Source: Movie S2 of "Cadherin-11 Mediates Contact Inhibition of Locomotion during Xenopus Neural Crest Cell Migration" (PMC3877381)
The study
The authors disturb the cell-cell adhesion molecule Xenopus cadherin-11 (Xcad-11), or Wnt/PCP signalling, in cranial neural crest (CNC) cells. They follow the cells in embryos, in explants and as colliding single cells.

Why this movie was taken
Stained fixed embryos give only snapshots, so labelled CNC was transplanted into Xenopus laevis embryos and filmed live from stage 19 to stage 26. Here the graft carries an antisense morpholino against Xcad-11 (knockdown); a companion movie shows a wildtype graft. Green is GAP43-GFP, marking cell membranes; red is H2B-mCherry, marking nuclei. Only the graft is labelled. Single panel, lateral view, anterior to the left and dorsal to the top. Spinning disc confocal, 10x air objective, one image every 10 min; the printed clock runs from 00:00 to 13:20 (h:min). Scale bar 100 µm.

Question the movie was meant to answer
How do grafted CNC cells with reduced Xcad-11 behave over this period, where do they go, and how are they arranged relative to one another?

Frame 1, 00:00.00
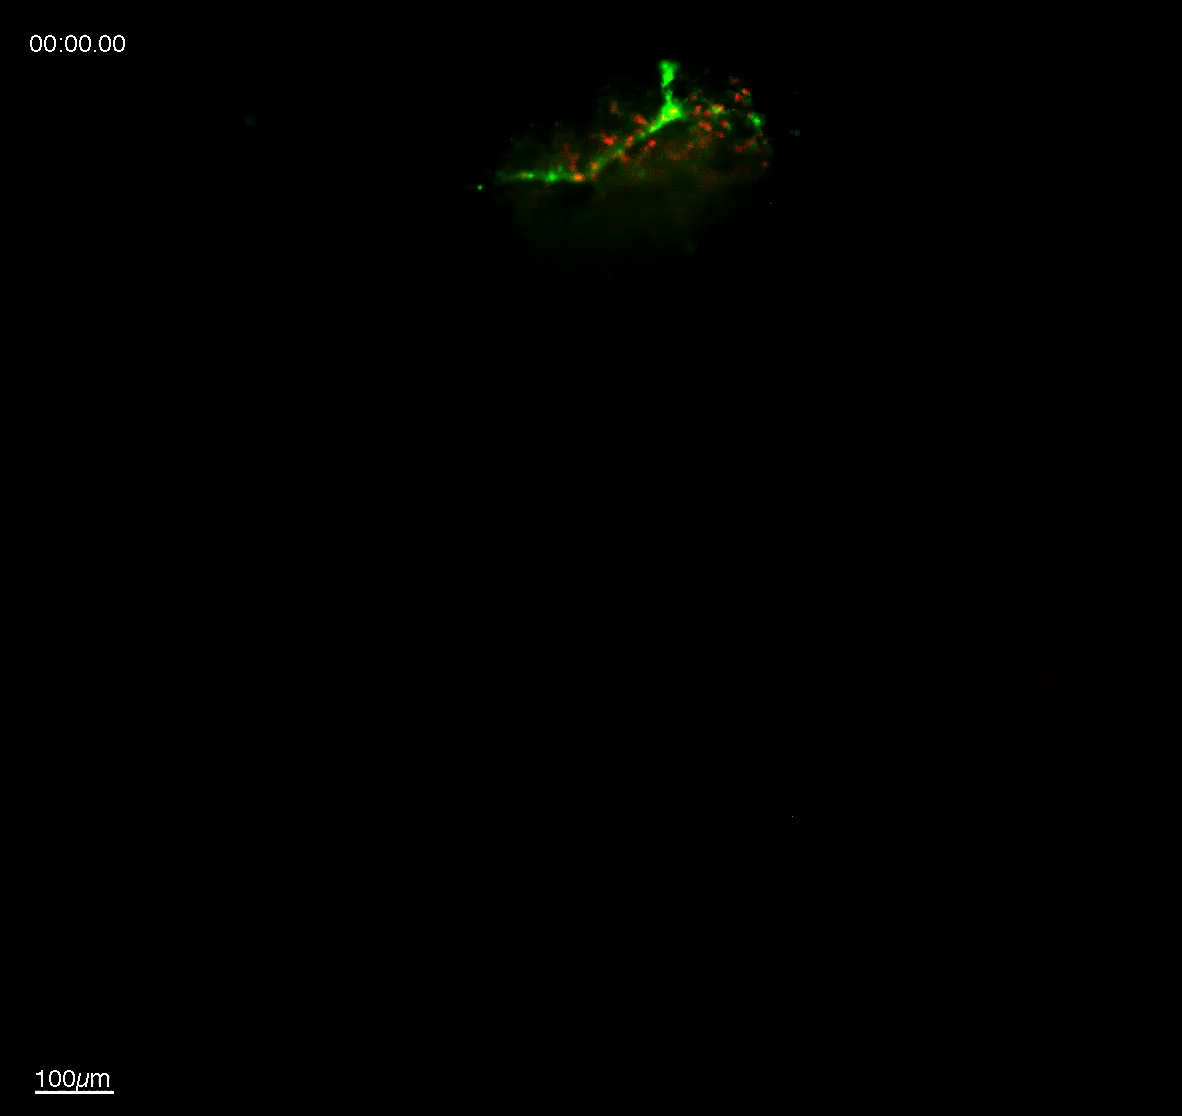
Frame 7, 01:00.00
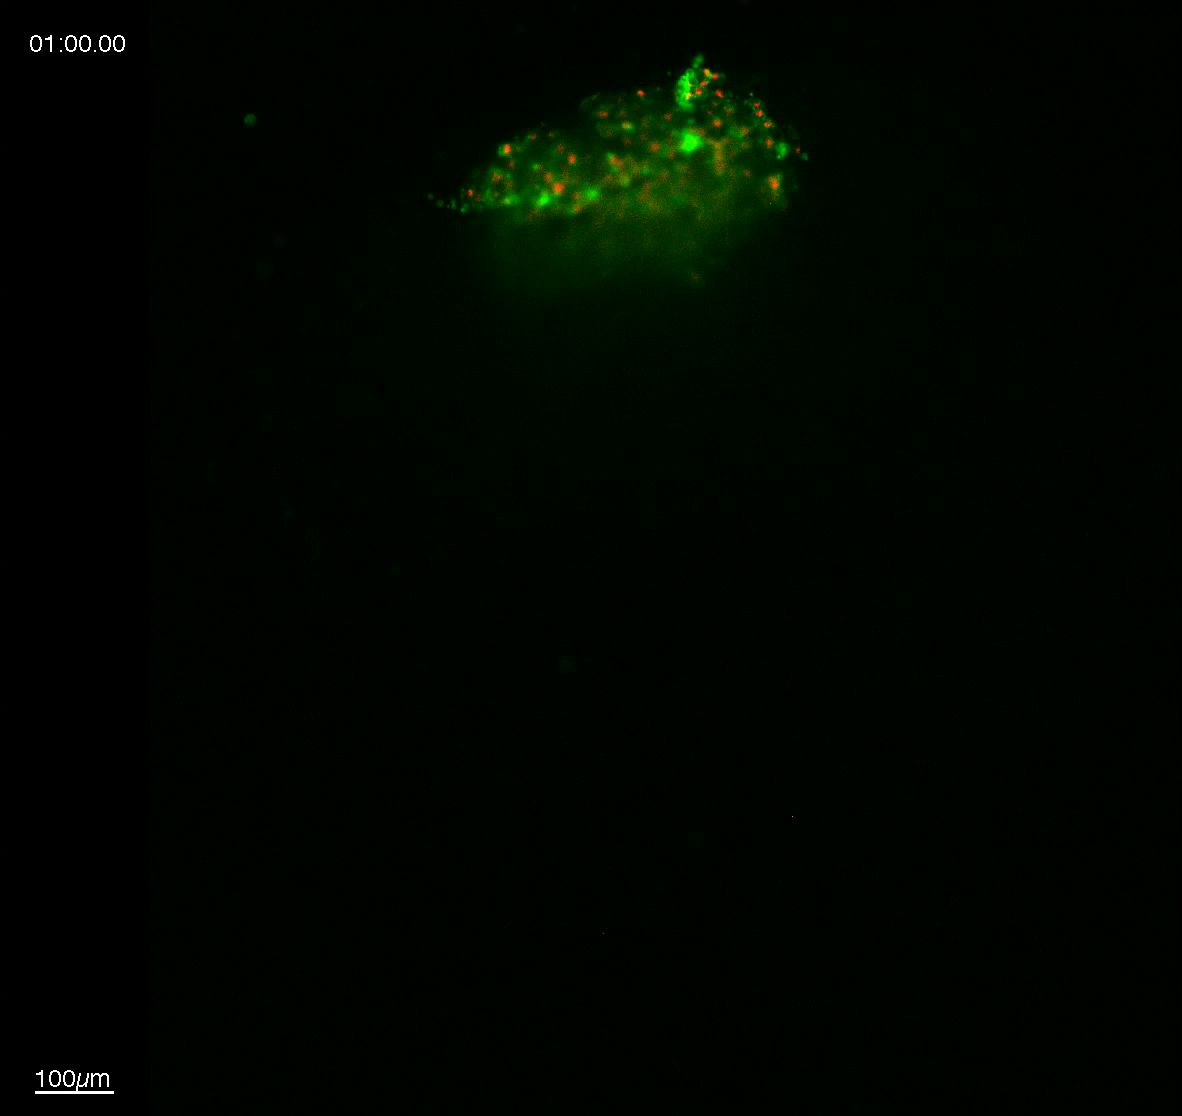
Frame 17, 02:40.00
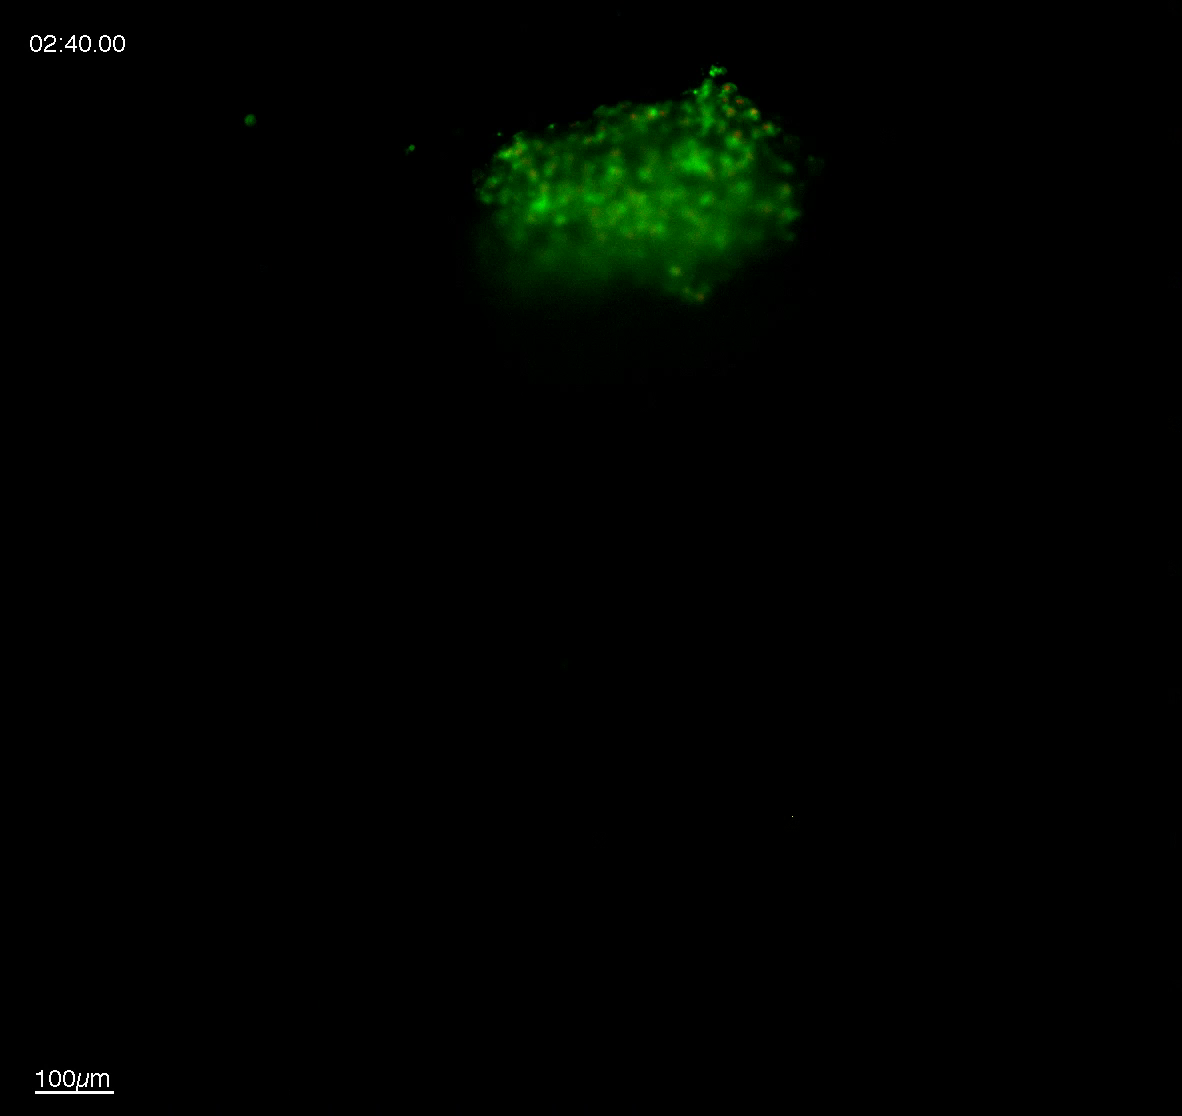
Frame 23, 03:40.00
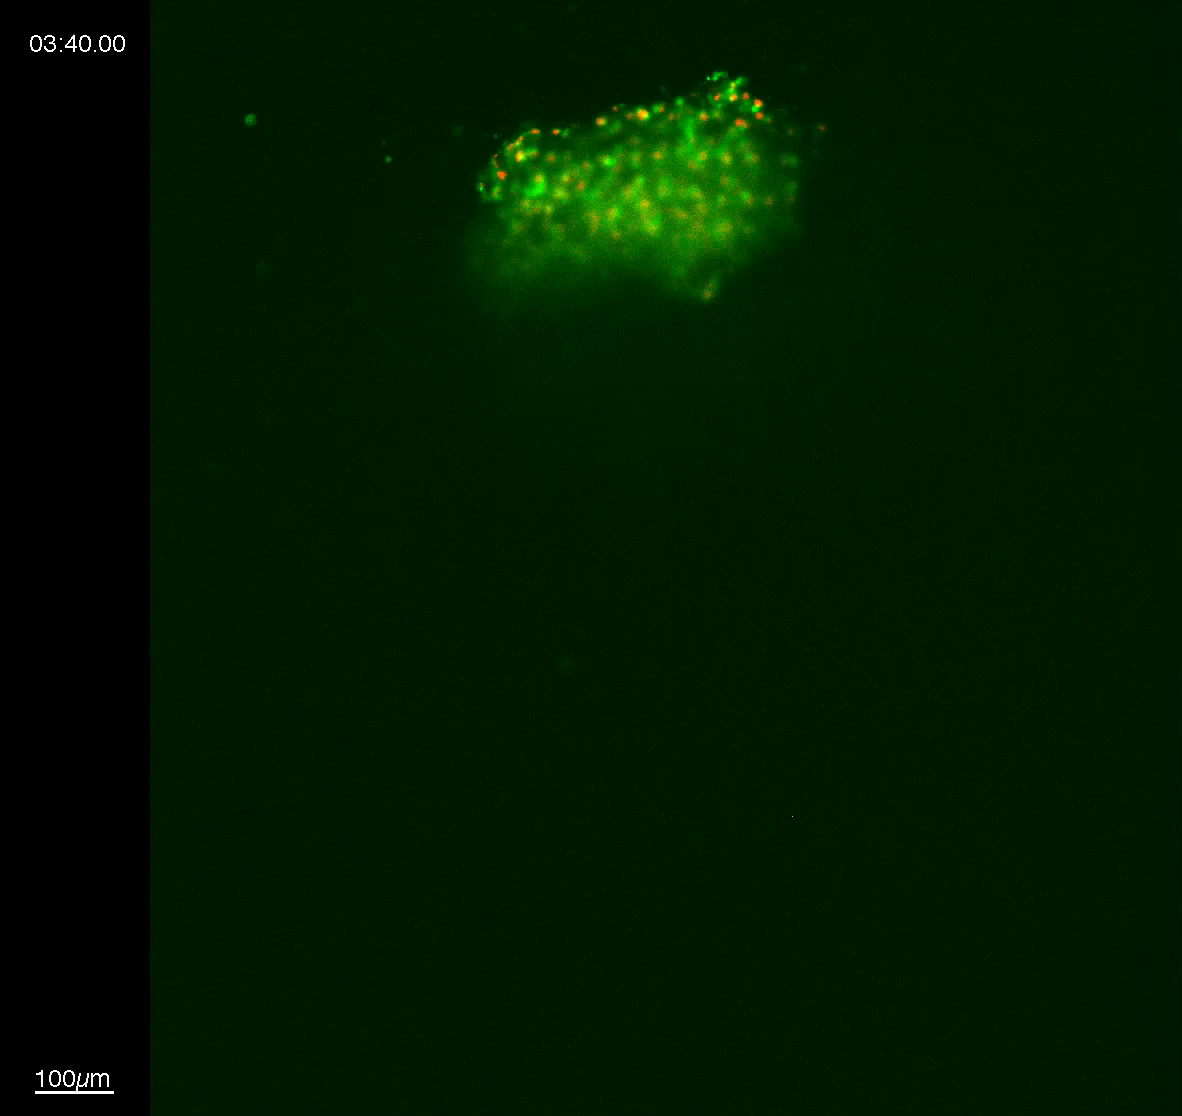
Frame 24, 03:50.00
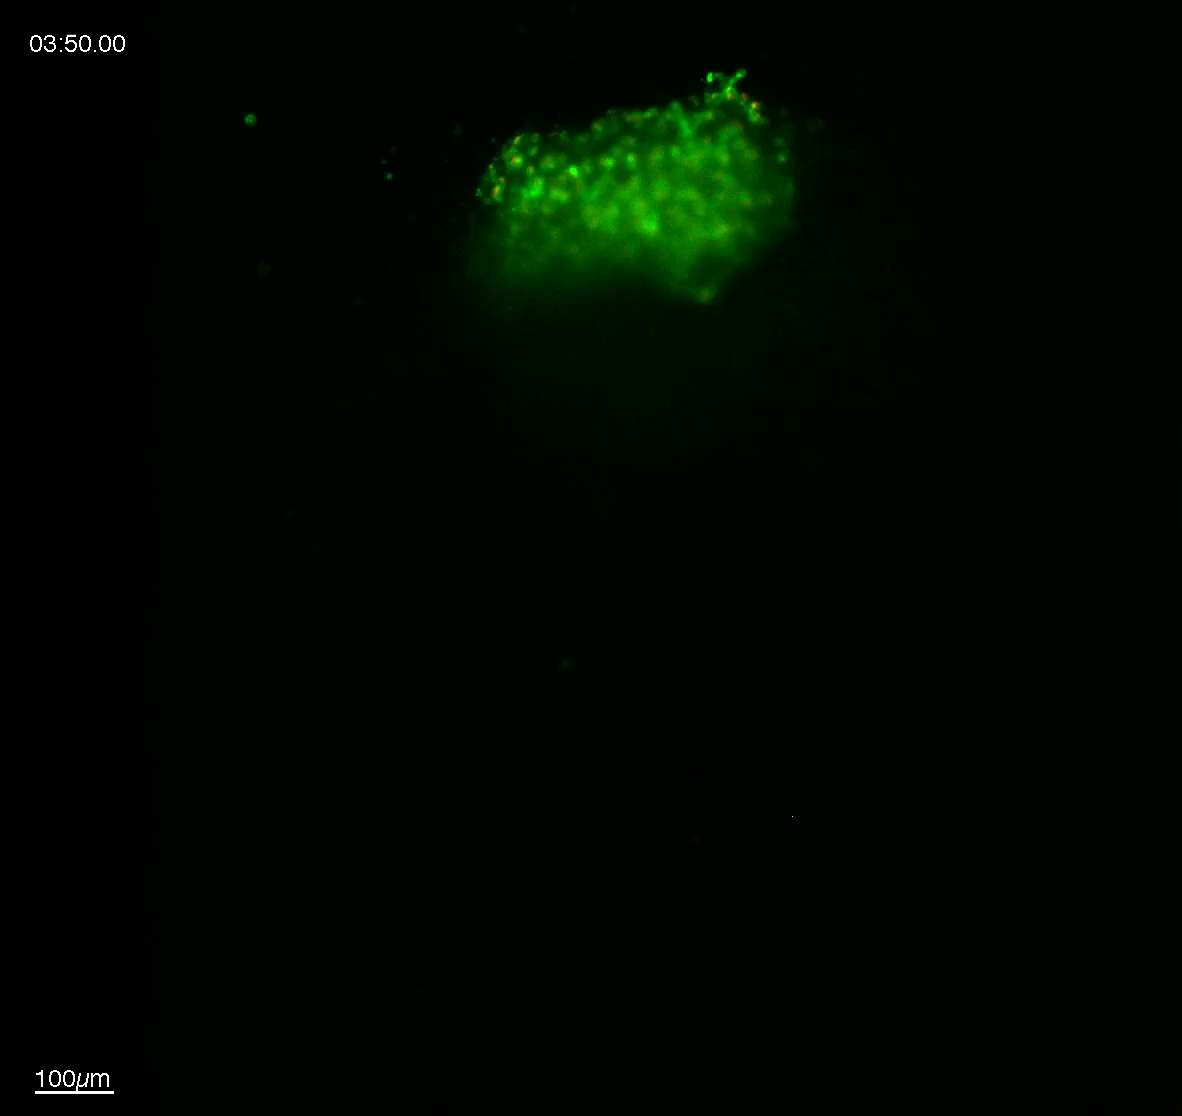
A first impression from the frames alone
Every ventral excursion leaves from the same short stretch of margin. Seen: three ventral excursions start from the posterior-ventral margin. These are the attached nub in the first hours (clear by about 01:00-02:40), the single lead cell at about 06:40-07:20, and the membrane strand and sparse nucleated file from about 09:30. The anterior-ventral border, which is longer, produces no ventral file in 13 h. Known: cranial crest enters defined corridors set by host guidance and repulsive boundaries. Inference: the knockdown cells may still read a host entry point but lack the means to exploit it. Alternatively, this part of the graft may hold less morpholino, or a different axial identity such as hyoid or branchial crest. The notes treat the three events separately. If they share a site, the defect lies more in recruiting followers than in finding the route.

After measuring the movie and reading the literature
Knockdown crest cells leave from one margin region
In one frog embryo, all three ventral events named in a knockdown neural crest graft start from one posterior part of its lower edge, but only one is a lasting exit, and in the single wildtype movie the early ventral streams also start behind the front 40% of the graft.

Three limits come first. There is one knockdown embryo, no host landmark and no morpholino dose label, so replication, host position and dose could not be tested. Two results oppose a general rule: the dn-Xcad-11 graft scatters on its anterior-ventral side, and Fig S2B shows ventral cells under the anterior part of another knockdown graft.

Cranial crest grafts normally slide ventrally as a sheet and then split into streams. The first reader proposed that three ventral excursions share one stretch of margin, perhaps a host entry point that the cells find but cannot exploit.

Here 3 of 3 named events lie at 0.62-0.74 of graft width. Tissue tracking links 2 of 3: the patch above the nub at 02:30 arrives at the strand root, and backward tracking returns to the nub to within about 8 px. The lead cell is some 25 µm further back. Only 1 of 3 is a lasting exit. The nub becomes flush with the margin. The lead cell gets about 35 µm ahead and is caught within 70 minutes. The strand, from 09:20, becomes a sparse file with some nuclei reaching roughly 150-190 µm.

One further cell leaves at the anterior-ventral corner. Dim ventral spots of unknown origin, and many anterior rim detections, also weaken exclusivity. The anterior border is blurred and glow-covered until about eight hours. Later it resolves and sends out no file; a pasted copy of the strand was detectable there at the two usable frames.

In the wildtype movie the anterior 40% makes no early ventral gain while streams leave posteriorly. That match is loose: wildtype stream tips span about 0.6-0.95 and the first bulge is at 0.4-0.6. The Dsh(DEP+) graft also sends a sparse file from its posterior-ventral corner. Residual exit through a normal stream position is therefore favoured, about 60%; the leading corner of a sliding sheet is the main rival, about 20%.

The cause is untested. Rotated-graft work argues against a pre-existing host entry point. "Failure to recruit followers" is not shown: the file has followers, and morphant cells are reported to lack protrusions.

The paper states the failure to form streams and names no exit site in what was read. What is left as new is small: the location and persistence of a residual exit in one embryo. Replicate knockdown embryos with landmarks and a dose label would settle whether it repeats.

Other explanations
1. Leading corner of a sliding sheet, about 20%. For: the mask centroid moves from (637,181) at f6 to (781,343) at f81, and the lowest point becomes the posterior-ventral corner; nub and lead cell are both caught up. Against: the strand keeps going past the corner.
2. Focus or glow hiding anterior exits, about 12%. For: lower contrast and more glow anteriorly before f50; unexplained dim ventral spots. Against: injected strand detectable at f62 and f71; anterior cells resolved from f66 with no file.
3. Local low morpholino dose, about 5%. For: the block is incomplete across embryos (76% loss of migration, n=94). No dose marker, so untested.
4. Recruitment failure (first reader), about 3%. For: the file is sparse. Against: it holds several followers, and the paper reports morphant cells blebbing without protrusions, so poor motility is simpler. Not separable here.
5. Host pre-pattern versus graft identity (a cause within the best explanation). Rotated ectopic neural crest and placode grafts in Xenopus formed streams along their rotated direction, against a pre-existing host entry point. Later host cues are not excluded.

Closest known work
Nearest opened: PMC3877381 (source). Same: knockdown sheet fails to form streams; Fig S2B has a few ventral cells. Left as new: position of the residual exit and the nub-to-strand tissue match, in one embryo.
PMC6497294 (Szabó 2019, opened at passages). Same: which parts of the Xenopus crest margin become invasion sites. Differs: streams said to emerge from crest-placode interaction without a pre-pattern, supported by rotated grafts; no cadherin-11 knockdown in the passages read.
PMC8714065 (Piezo1, opened at passages). Same: knockdown crest grafted into uninjected Xenopus hosts, shorter streams. Differs: streams lose definition and gaps rather than leaving one sparse file.
PMC12083869, PMC5536867, PMC6113226: abstracts in search only, not opened; related contact-inhibition work. The earlier cadherin-11/Trio paper, cited as [19], did not come up and was not read, so it could already show this.

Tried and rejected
First exit-detection script crashed, rerun as; its counts mix rim cells, repeats of the same cell and possible compression blocks with true exits, so they were read with the images and are reported as counter-evidence. Strand injection failed at f64, f68 and f79 (zero noise); f62 and f71 used. Dsh(DEP+) profile at f61 is unreliable (threshold picked up scattered cells). Movie S3's first frame resembles its last (mean difference 0.42, against 0.93-1.25 for neighbouring frames), so it was not used as a starting state. Not run: blind repeat of exit scoring, single-cell tracking of nub cells into the strand.

